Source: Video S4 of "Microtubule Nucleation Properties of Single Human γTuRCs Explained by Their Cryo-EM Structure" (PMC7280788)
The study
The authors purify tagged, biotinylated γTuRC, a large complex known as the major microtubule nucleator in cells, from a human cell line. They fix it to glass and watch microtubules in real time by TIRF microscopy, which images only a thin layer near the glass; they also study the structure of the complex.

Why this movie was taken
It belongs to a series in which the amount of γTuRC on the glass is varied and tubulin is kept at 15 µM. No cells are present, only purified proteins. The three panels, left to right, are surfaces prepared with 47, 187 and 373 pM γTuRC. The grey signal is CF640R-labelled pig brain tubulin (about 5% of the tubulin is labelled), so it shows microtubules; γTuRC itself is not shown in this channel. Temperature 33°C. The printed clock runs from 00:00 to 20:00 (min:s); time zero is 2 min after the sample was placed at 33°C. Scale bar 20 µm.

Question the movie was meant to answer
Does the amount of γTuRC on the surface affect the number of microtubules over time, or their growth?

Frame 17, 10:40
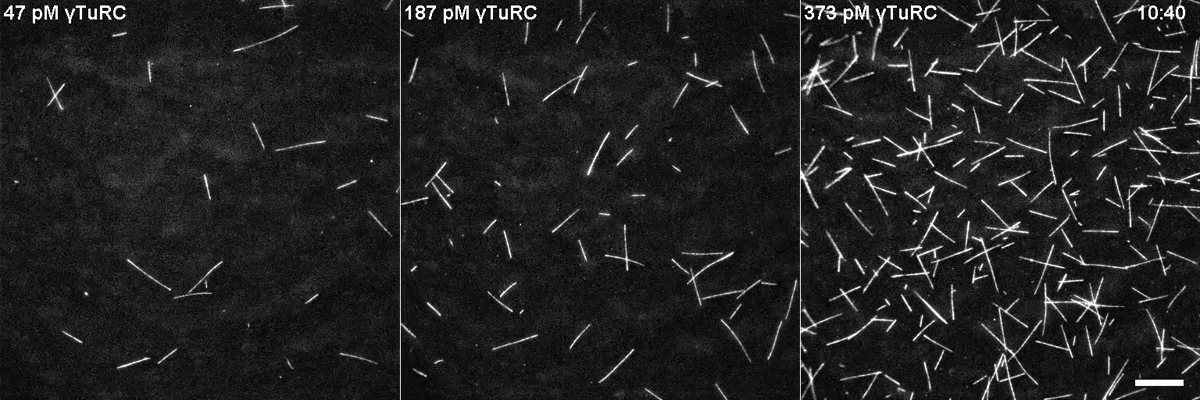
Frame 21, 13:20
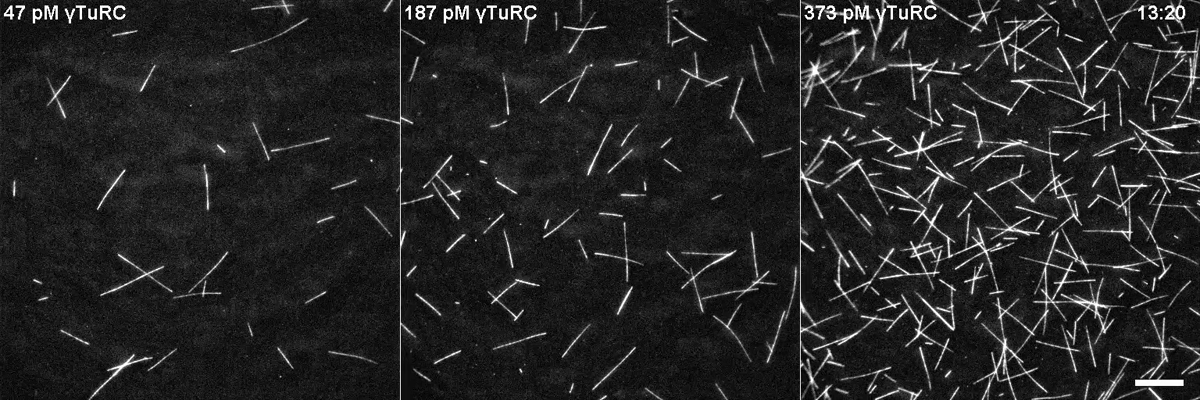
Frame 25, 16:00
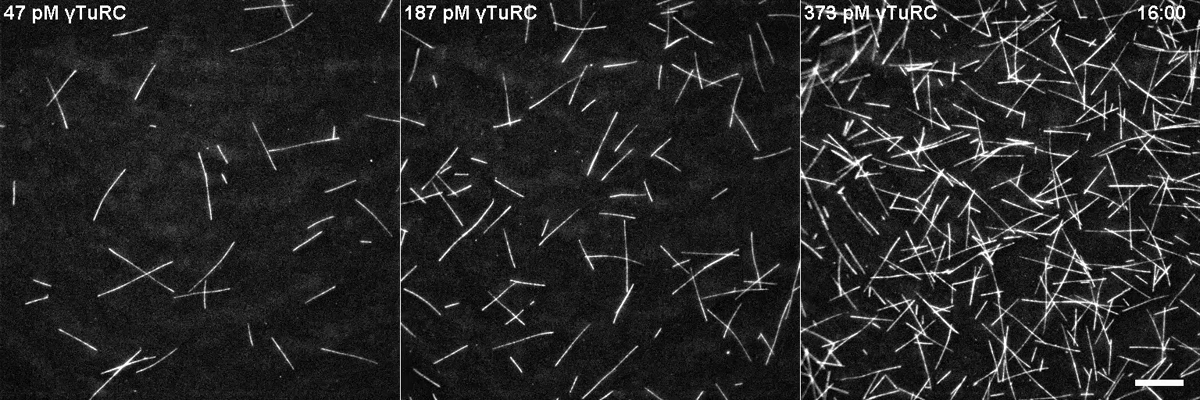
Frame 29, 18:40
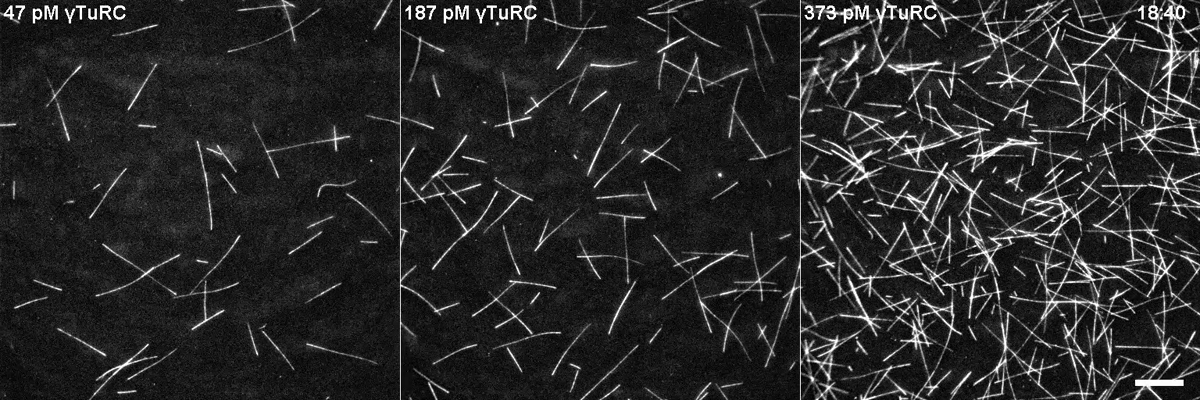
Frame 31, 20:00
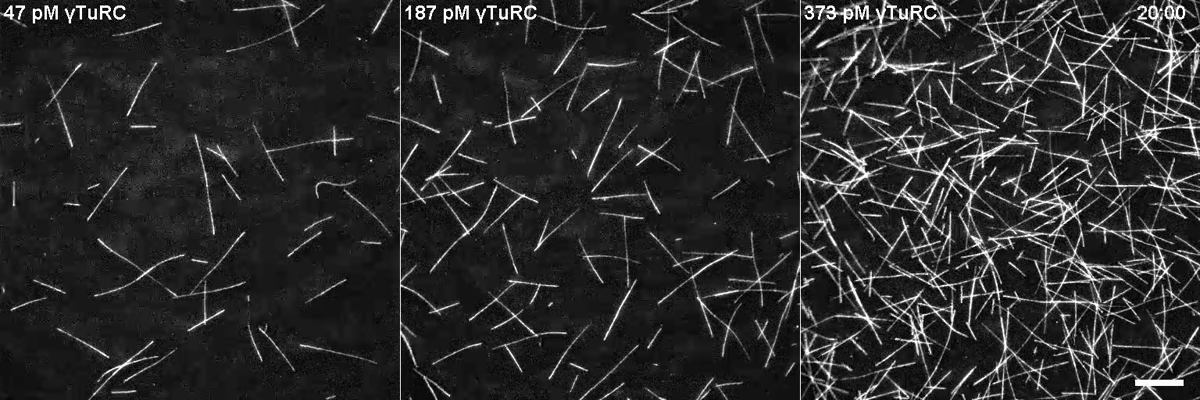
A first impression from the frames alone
A microtubule grows straight for minutes, then its shaft bows and its tip hooks while assembly continues. Seen: the filament is straight until 16:40, wavy at 17:20 and hooked by 18:40. It lengthens from about 16 to 22 µm while the far end stays fixed. Known: complete microtubules are stiff, so thermal motion alone should not produce this. Inference: growth against a stuck tip could buckle the shaft, which would make it a force-producing event between a γTuRC cap and a glass contact. A lattice change (protofilament number, defect or damage) imposing intrinsic curvature is an alternative. Buckling should relax on release, whereas intrinsic curvature should extend as the tip grows. The continued curling with growth leans slightly toward a curved new lattice or repeated sticking.

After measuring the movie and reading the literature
One growing anchored microtubule bows into a hook
In one microtubule held to the glass at its starting end, a shaft that had been straight for minutes bowed into a hook as it kept growing, most likely because growth pushed against a tip that was held back at times, although what held the tip was not seen.

The limits come first. This is one filament; the tests that would settle the cause (cutting or releasing it, the authors' 5 s data, imaging γTuRC) could not be run, and some measurements speak against the simplest reading.

The event itself is real. In the 47 pM panel a filament is straight at 16:40, wavy at 17:20 and hooked by 18:40, while its contour grows from 13.8 to 20.7 µm. It is a single filament, drift is negligible and neighbours stay in place.

A spot and then a stub mark its base in frames 10-16; a 7.6 µm rod appears at once in frame 17, starting from the same place and growing only at the other end. The paper describes such 'falling' γTuRC-anchored microtubules, so the base is probably a γTuRC cap, although γTuRC is not shown here.

Microtubules are stiff, so a hook needs a force or an altered lattice. The first reader leaned slightly toward curved new lattice or repeated sticking. Against curved lattice as the main cause, lattice that had been straight for minutes bends, and the sharpest point moves 4 µm along the lattice. For growth against a held tip, contour rose 4.2 µm between frames 28 and 31 and about 4.0 µm of it went into the arc between base and one tip site. The force needed is within the known pushing range and the bending energy is far above thermal, using an assumed stiffness (inference).

Against a simple pin: the tip stood still in only one of five intervals, and waviness began while it was still advancing. In frame 30 it lay 2.3 µm beyond the site without the bend relaxing; by frame 31 it was back, and lattice had moved back past the site while the bending energy doubled. Growth did not slow, whereas it does at built walls. No spot marks the site. The small bend in frame 23 appeared without measured growth, so it is not counted as support. Repeated sticking, friction or a part of the tip outside the TIRF layer remains a serious rival.

I found no second case in the four other movies viewed or, by eye, in the 47 and 187 pM panels. Of the scan's other hits, 11 sites were inspected and none was a hook; the rest were not inspected individually.

The source paper does not mention bending in the text searched; Figure 3A shows the field without comment. Buckling with continued growth and tip slipping is already published for seeds and walls (PMC6035287). What is left is the γTuRC setting, in one filament: a probable cap stayed attached for 2-3 min while its microtubule was bent. Whether the cap itself bore load is untested, because the shaft may also touch the glass about 4 µm from the base.

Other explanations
1. Repeated sticking or friction along the shaft, part of the tip outside the TIRF layer, or an unseen object moving the tip: about 25%. For: frames 30-31 and waviness before the tip stalls; methylcellulose is present. Against: tip at one site in 3 of 4 late frames and net length accounted for. Not separable at 40 s steps.
2. Curved new lattice or a fixed defect as the main cause: about 9%. For: the hook lies near the tip and grows with it; the bend keeps a constant distance from the tip. Against: old straight lattice bends and the bend moves 4 µm along the lattice. A minor contribution is not excluded.
3. Flow or stage drift: about 2%. Drift at most 0.3 px, neighbours in place, sealed chamber.
4. Push by the neighbouring growing filament: about 2%. Its tip is about 5 µm away when bending starts and the nearest shaft barely moves.
5. Open tubulin sheet at the tip, as with kinesin-5: about 1%. The hooked part is as bright as the shaft or brighter; no motor present.
6. Two crossing filaments: under 1%. Continuous bend with no second end.

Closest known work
PMC6035287 (opened, passages read), the nearest: microtubules growing from seeds against microfabricated walls slide, stall or buckle; buckling is continued growth with the end at one place, and one tip slipped. Same: bowing with continued growth, slipping. Differs: deliberate wall, stabilised seed, growth slows. Left as new: only a γTuRC-type anchored base and an accidental, unidentified tip contact, in one filament.
PMC5079405 (opened, passages read): review of 3-4 pN pushing forces and buckling.
PMC4600729 (opened, passages read): kinesin-5 gives plus ends curved by at least 90 deg; 0 of 38 with kinesin-1. Similar shape, different cause.
PMC10940162 (opened, passages read): release of microtubules from γTuRC; no plus-end buckling in the passages read.
PMC4790857 (not opened, search result only): bends in cells from shaft transport toward transient pinning points.
PMC9930161 (not opened, search result only): γTuRC stays on nucleated microtubules for tens of minutes.

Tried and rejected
An automatic scan of filaments over 8 µm (266, 394 and 513 frame-wise detections, not distinct filaments, in 47 pM, 187 pM and the 12.5 µM panel of mmc6) found the target at 74, 82 and 114 deg of turn, against medians of 8-9 deg. It also flagged 40 non-target detections over 40 deg. I inspected 11 non-target sites: meeting or touching filaments, or no real hook; the other flagged sites were not inspected one by one. My earlier count of twelve was wrong.
I considered a filament landed from solution, because 7.6 µm appears at once in frame 17. Rejected as less likely: a spot, then a stub, sit at the same base in frames 10-16 and the base end never grows, as in the paper's falling class.
Fixed lattice curvature as the main cause was tested and is disfavoured. I no longer use the frame 23 bend as evidence for buckling.

